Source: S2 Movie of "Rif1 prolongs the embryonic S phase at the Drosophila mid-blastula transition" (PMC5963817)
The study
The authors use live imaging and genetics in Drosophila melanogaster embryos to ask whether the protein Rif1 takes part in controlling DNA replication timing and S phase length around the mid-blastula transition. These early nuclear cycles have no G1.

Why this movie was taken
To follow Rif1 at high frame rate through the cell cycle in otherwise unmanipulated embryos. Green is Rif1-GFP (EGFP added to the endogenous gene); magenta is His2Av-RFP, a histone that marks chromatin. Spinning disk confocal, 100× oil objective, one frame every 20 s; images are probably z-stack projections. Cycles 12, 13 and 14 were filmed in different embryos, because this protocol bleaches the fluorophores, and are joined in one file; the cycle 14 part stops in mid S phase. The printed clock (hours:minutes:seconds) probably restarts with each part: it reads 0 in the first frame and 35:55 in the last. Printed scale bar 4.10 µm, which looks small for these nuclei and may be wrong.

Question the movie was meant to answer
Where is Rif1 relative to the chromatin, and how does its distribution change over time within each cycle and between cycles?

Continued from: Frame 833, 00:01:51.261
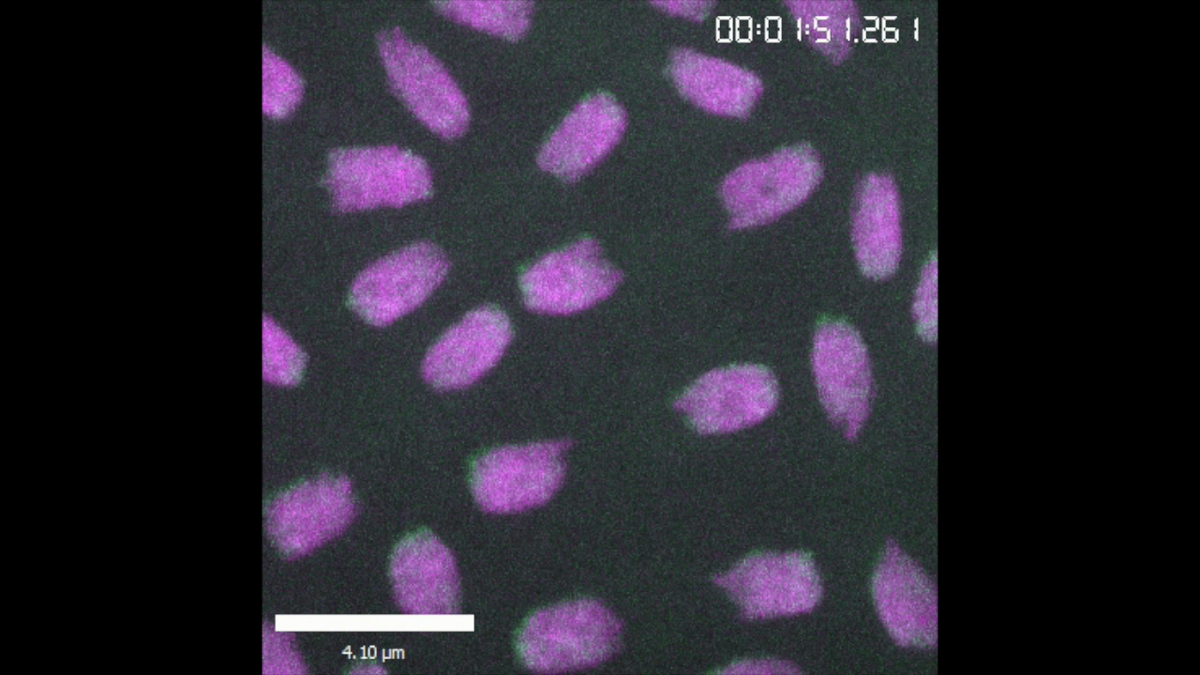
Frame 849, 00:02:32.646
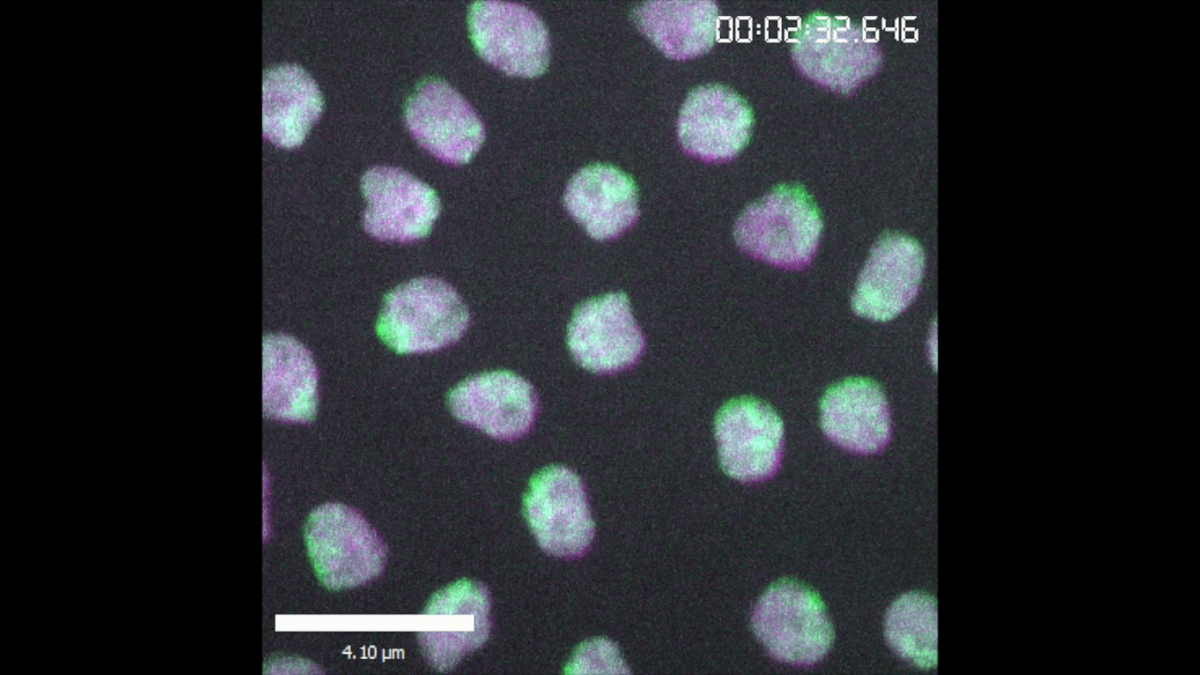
Rif1 loads massively within about 40 s, as the telophase chromatin rounds up into cycle 14 nuclei and S phase presumably begins. Edge crescents at 2:12 spread by 2:32 into strong, uneven signal throughout each nucleus, almost three times that at 1:51, while nuclear area shrinks slightly as the ovals round up; accumulation therefore owes nothing to swelling. The cytoplasmic Rif1 haze thins meanwhile, suggesting that it was largely real protein, now drawn into the nuclei by import and chromatin binding, though bleaching contributes. Dephosphorylation as Cdk1 activity falls probably drives this, though neither is marked here.

Rif1 also begins to favour particular chromatin. A fringe shared by most nuclei is probably channel offset or drift, but bright patches on differently facing sides cannot be. In several nuclei with a trailing chromatin tip, Rif1 is strongest on the opposite, poleward side, strengthening the pericentromeric reading. His2Av-marked arms have mostly retracted, so decondensation may expose more binding sites. Broad loading resembles cycles 12 and 13; any cycle 14 difference should lie in retention.

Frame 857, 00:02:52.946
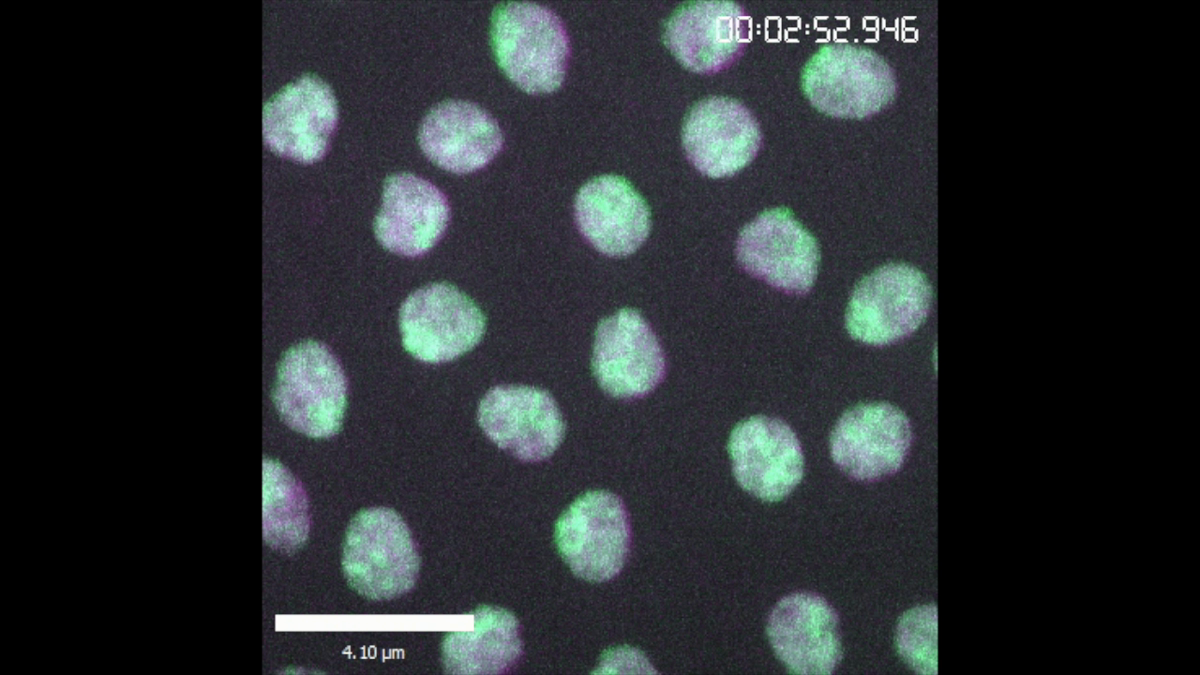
The new cycle 14 nuclei keep their Rif1 and begin sorting it into chromatin domains. Within 20 s, the uneven signal resolves into brighter patches inside several nuclei. One that had mainly a bright edge now shows several separate patches across its face, while others keep a single large patch on one side. Both patterns could reflect clustered pericentromeric satellites seen at different angles as nuclei turn, though neither satellites nor tilt is marked. The patches could form as Rif1 gathers on satellites, as satellites compact, or as Rif1 spreads more thinly elsewhere.

The channel offset around most nuclei has shrunk, so part of the earlier edge crescents was probably drift; the patches that remain overlie His2Av and are therefore more convincing. Most nuclei have become rounder and only slightly larger, as expected while the last chromosome arms retract and import continues. Rif1 is still broadly nuclear, so no release is visible yet.

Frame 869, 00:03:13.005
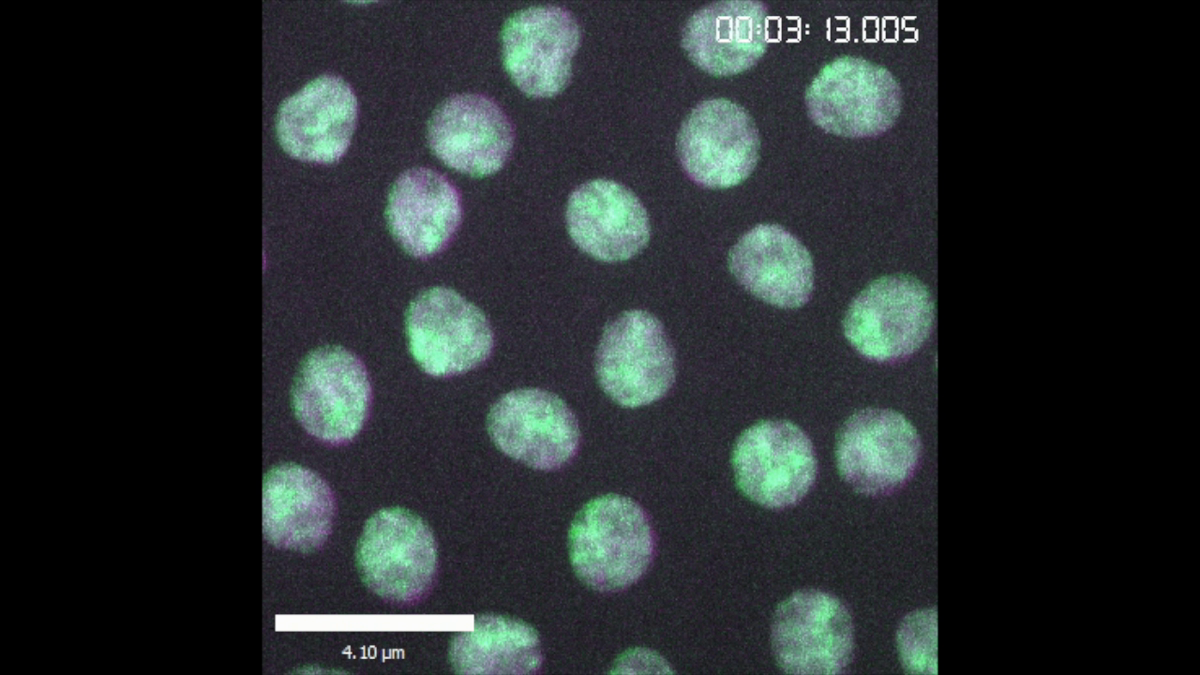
The young cycle 14 nuclei are still taking up Rif1 and unpacking their chromatin, with no sign of release. In 20 s most become slightly larger and rounder, and several lose the angular outlines left by trailing arms. The Rif1 signal gains on His2Av across nearly all of them, probably because import and binding continue while decondensing chromatin spreads its histone more thinly; faster bleaching of RFP could contribute.

Rif1 remains broadly distributed, but many nuclei now show bright patches well inside their outline, where the channel offset, visible again at many edges, cannot create them. Some patches have changed shape or position: one nucleus with patches toward its side now has a central one. Nuclear turning, relaxing chromatin or satellite domains coming together could each explain this. The patches are still broad, as at a similar stage of cycle 13, so sorting into compact foci has barely begun.

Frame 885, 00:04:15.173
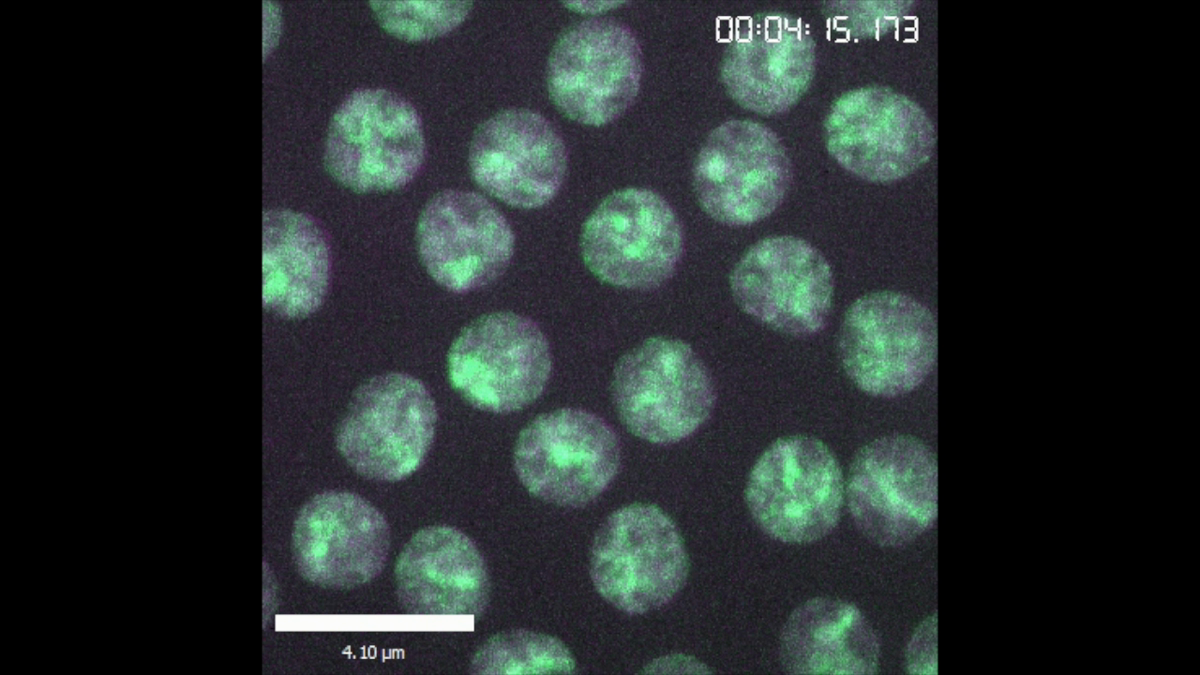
The cycle 14 nuclei now concentrate Rif1 into persistent chromatin domains as they swell and round up. In about a minute nuclear diameter grows by roughly a sixth, so import is probably still expanding the nucleus. His2Av and broad Rif1 signals dim across most of each nucleus, partly through dilution, while the Rif1 patches stay bright and gain sharper edges. Dilution alone should dim both, so these domains either hold Rif1 more tightly, gain more of it or resist unpacking.

Several patches keep their place as they sharpen: in two neighbouring nuclei, one eccentric domain stays on the same side throughout. This favours sorting in place over nuclear turning for these two. Others form bars or branched shapes, perhaps neighbouring chromosomes' satellites clustered together. In some, bright His2Av coincides, as expected for compact heterochromatin.

At this time after anaphase, cycles 12 and 13 also held Rif1 foci, so longer retention cannot be judged yet.

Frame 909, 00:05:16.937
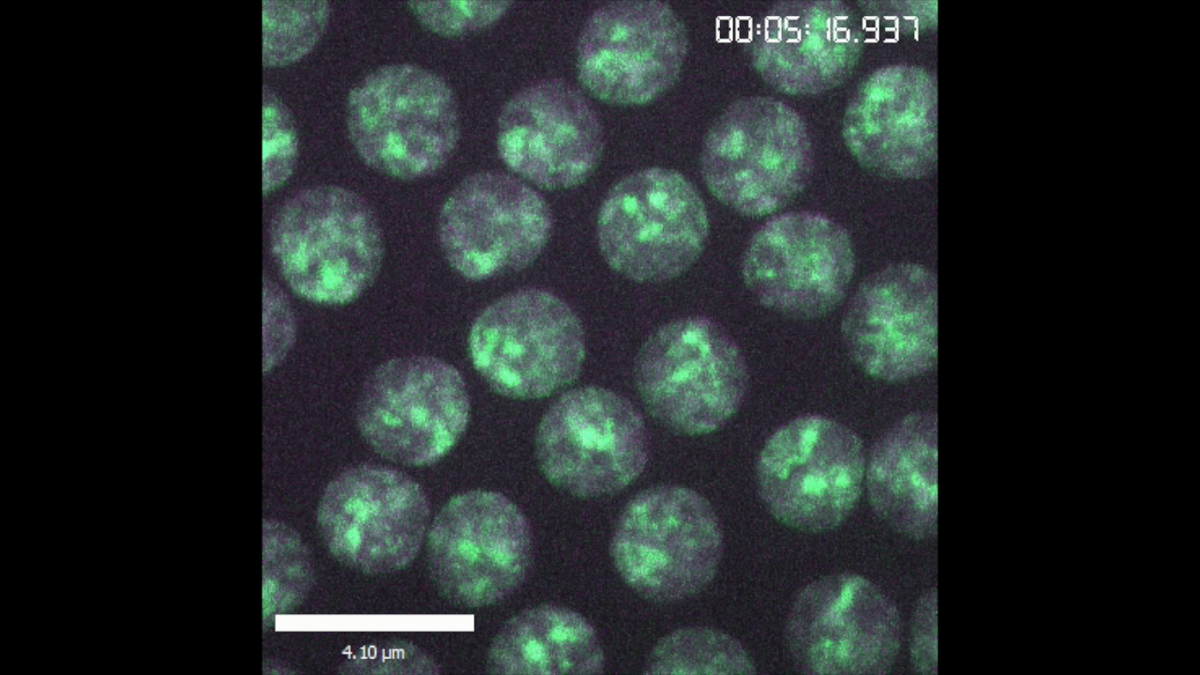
Rif1 in the cycle 14 nuclei is now withdrawing into discrete chromatin foci, probably individual satellite blocks or small clusters of them. Nuclear diameter grows by only another 6 to 8%, and broad patches come apart: one nucleus's large eccentric patch resolves into several spots and bars on the same side, while a neighbour's continuous bar breaks into separate foci by 5:16. Expansion could pull clustered satellites apart, or Rif1 could leave the chromatin between them; turning could also reveal gaps. Not every domain splits, as one central nucleus keeps a single compact cluster throughout.

The surrounding chromatin holds weaker, grainy Rif1, so contrast rises without any clear loss of the main domains. Selective release from early-replicating euchromatin would fit, though dilution contributes and replication is unmarked.

About five minutes after anaphase onset, cycle 12 nuclei had only a few foci left, whereas these have many. Retention therefore already outlasts cycle 12, although this brighter embryo makes foci easier to detect; cycle 13 also held foci now, so that comparison remains open.

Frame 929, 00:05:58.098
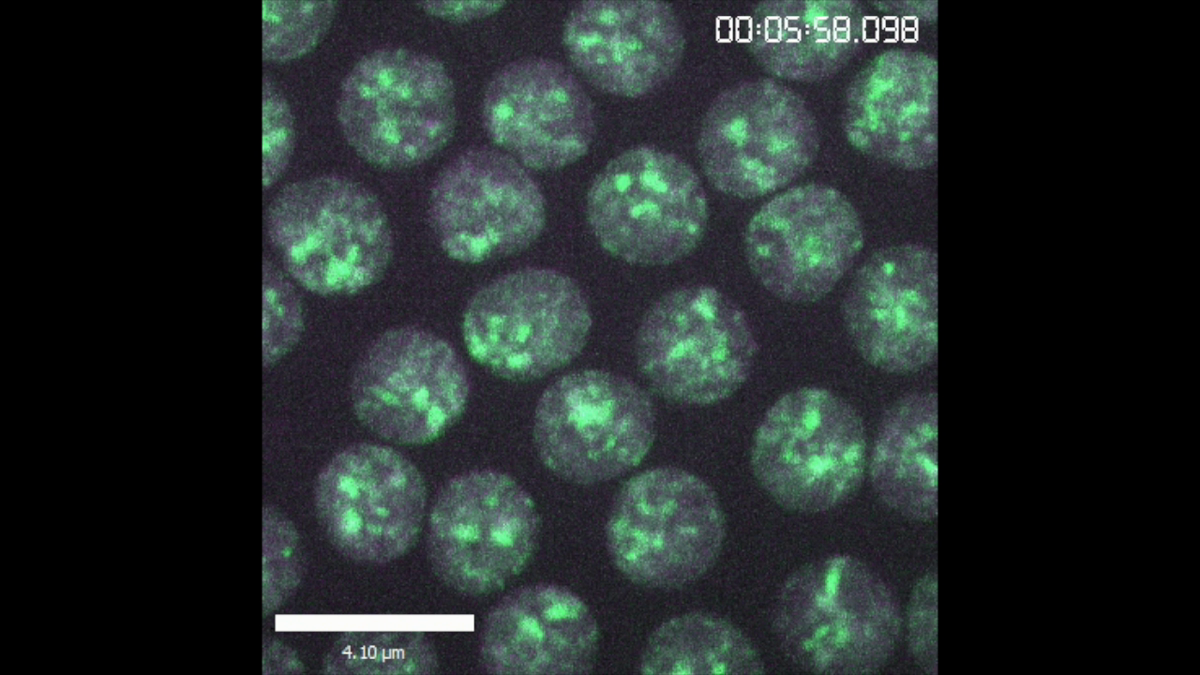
The cycle 14 nuclei keep Rif1 on their chromatin domains while the surrounding signal falls further, so the foci stand out as compact, sharply bounded blocks. In one nucleus, three foci keep their triangular arrangement for 41 s as they sharpen, arguing that stable satellite blocks retain or gain Rif1 in place rather than being reshuffled. Another nucleus's broad side patch separates into several spots, and the central nucleus that had kept one cluster now shows smaller foci around it. Those may be smaller heterochromatin blocks uncovered as nearby Rif1 thins, or pieces separating from the cluster.

The nuclei still swell by roughly 5%, too little for dilution alone to explain the sharpening easily; release from intervening chromatin or satellite compaction probably contributes.

At nearly this time after anaphase, cycle 12 Rif1 was approaching uniformity, whereas here no major domain has clearly been lost. Cycle 13 also held bright foci now, so the decisive comparison is still ahead.

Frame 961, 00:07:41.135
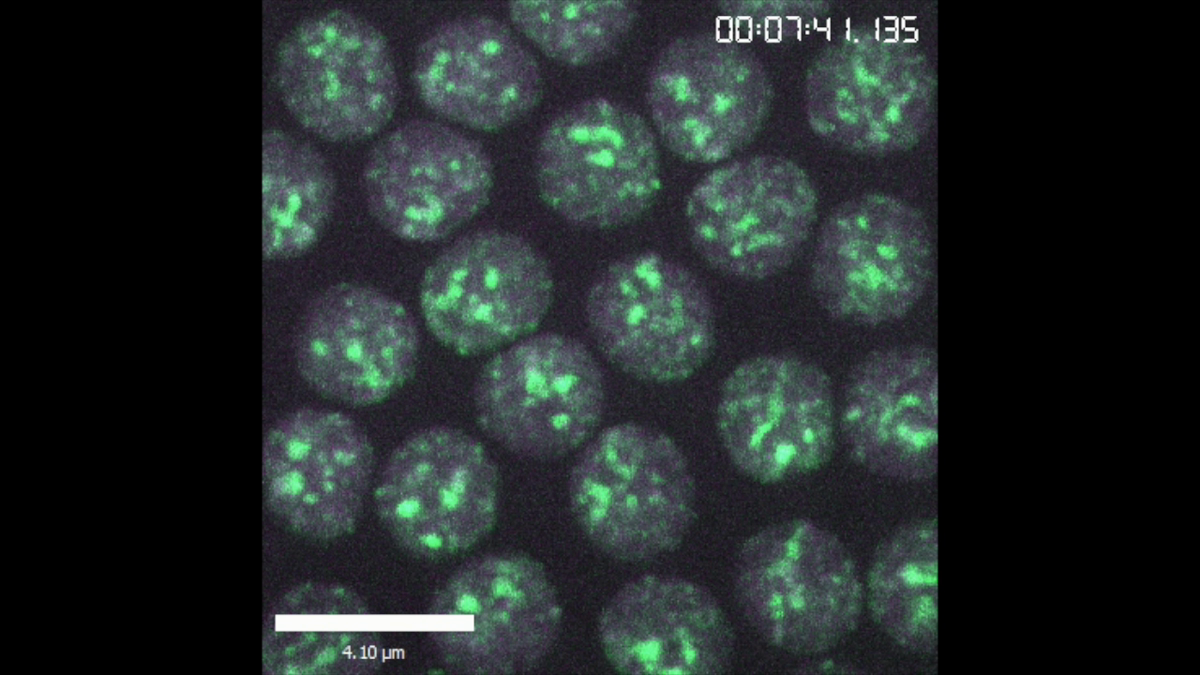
The cycle 14 nuclei keep Rif1 on their major chromatin domains while clustered domains separate into individual foci. In the central nucleus, the single large cluster becomes two-lobed by about 6:40 to 7:00 and two distinct foci by 7:41, while a third, smaller one below them sharpens. This favours pieces separating over mere unmasking, at least there. In its upper neighbour, a few recognisable foci move apart as Rif1 thins between them. Nuclear diameter grows only about 5 to 7%, so swelling alone seems too little; decondensing chromatin between satellite blocks, and Rif1 release from it, probably help.

Foci within a nucleus also differ: some His2Av-dense blocks carry proportionally less Rif1 than others. Satellites may bind Rif1 to different extents, or a few may already be losing it. One domain looks weaker by 7:41, but a focus shift could explain that.

About seven minutes after anaphase onset, cycle 12 Rif1 was already uniform, so retention is now clearly longer. Cycle 13 foci were only starting to thin around this stage, so that comparison remains open.

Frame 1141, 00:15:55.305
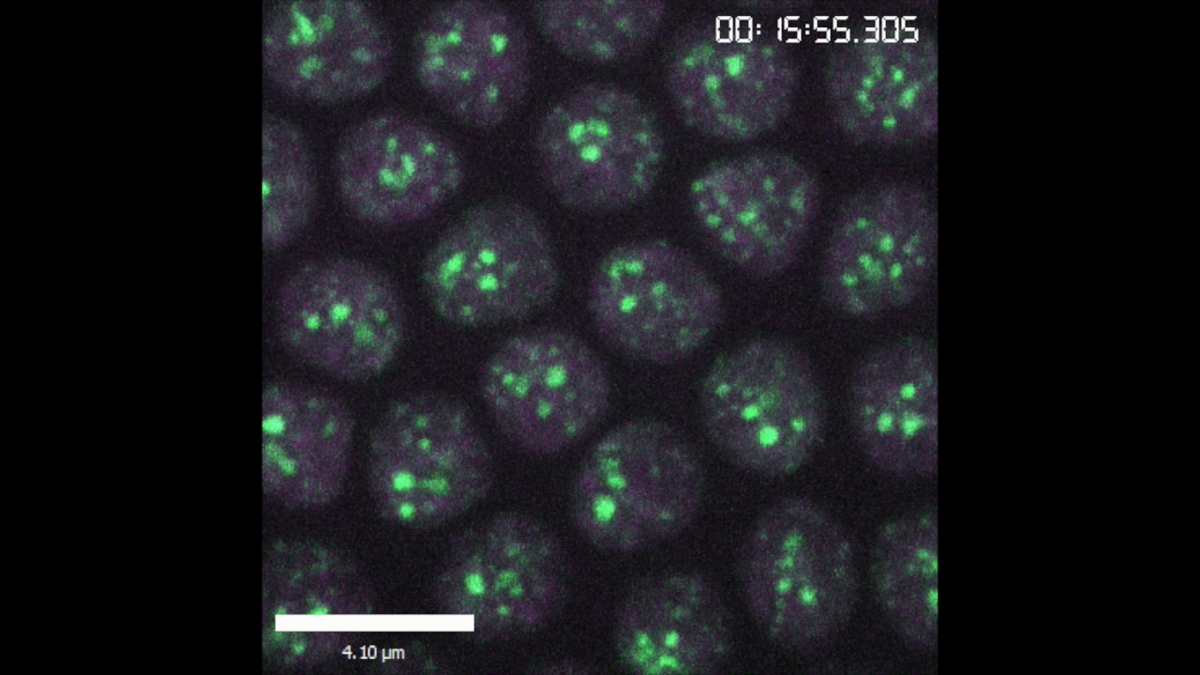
The cycle 14 nuclei now hold Rif1 on chromatin clearly longer than cycle 13 nuclei did, settling the comparison left open. Cycle 13 foci were gone by about 13 to 14 minutes after anaphase onset, yet nearly every nucleus here still has several bright ones past 15 minutes. Low Cdk1 activity probably lets Rif1 and PP1 keep blocking satellite origins, lengthening S phase, though neither kinase activity nor replication is marked.

Release has nevertheless begun, domain by domain: distinct foci fall from roughly 17 to 10 per nucleus, counted relative to the brightest. In one nucleus a broad side domain fades into a diffuse patch after about 9:00, while two compact foci beside it persist; in another, a bar shrinks away but the focus at its end stays bright. Many small foci weaken too. Bleaching probably dims everything, but cannot by itself make neighbouring domains diverge so strongly. Nuclear size barely changes, so dilution contributes little. In other work, the remaining Cdc7 kinase activity drives such release in cycle 14 (PMC9245680). A neighbouring nucleus keeps its three main foci throughout, suggesting that certain satellites are held for later replication.

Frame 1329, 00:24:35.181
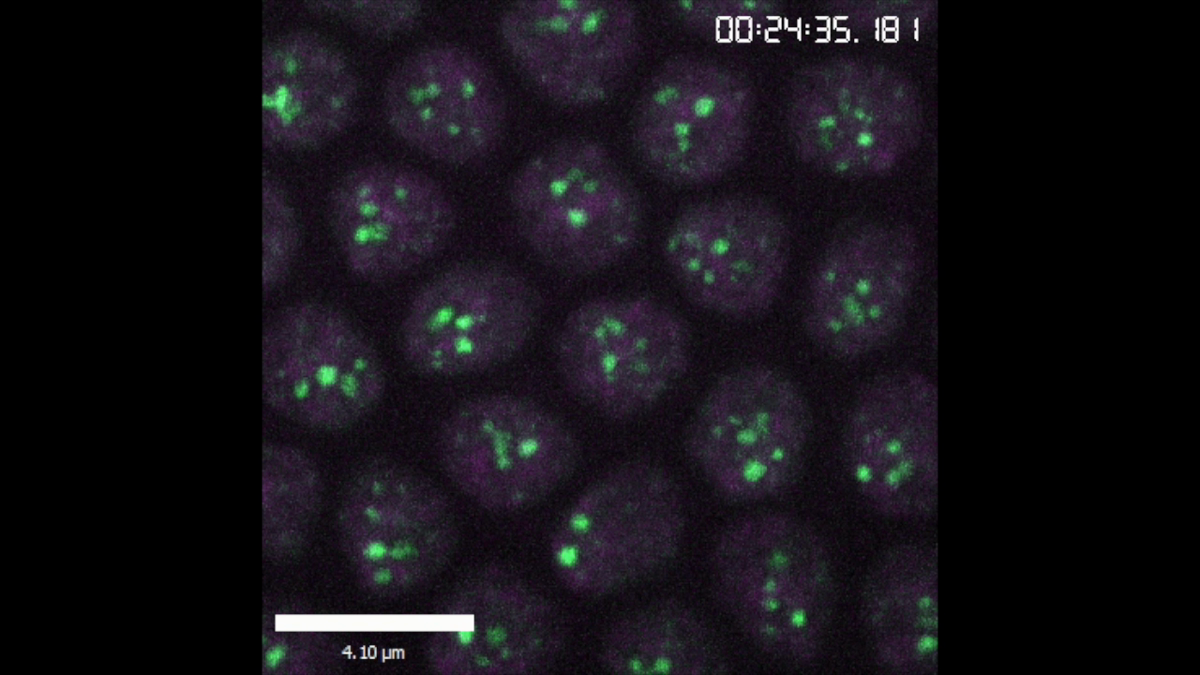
The cycle 14 nuclei have pared Rif1 down to a small set of late-holding chromatin domains. Many minor foci seen at 15:55 fade into the nucleoplasm, mostly by about 20:00, while the main ones persist. One nucleus with a row of foci ends with just two compact ones; its neighbour keeps the same three throughout. Nuclear size hardly changes, so dilution explains little. Bleaching probably hides some weak foci, but the differing fates of comparably strong ones still favour release on separate schedules.

A diffuse, bar-like domain beside a bright focus has stayed marked for nearly nine minutes, so a loose appearance alone does not mean imminent release; it may be a less compact satellite. In another nucleus, foci draw closer together, perhaps by chromatin movement or nuclear turning.

At this age cycle 13 nuclei had already entered mitosis, yet no chromosome condenses here. Low Cdk1 activity probably permits both the long interphase and continued origin restraint at the remaining satellites.

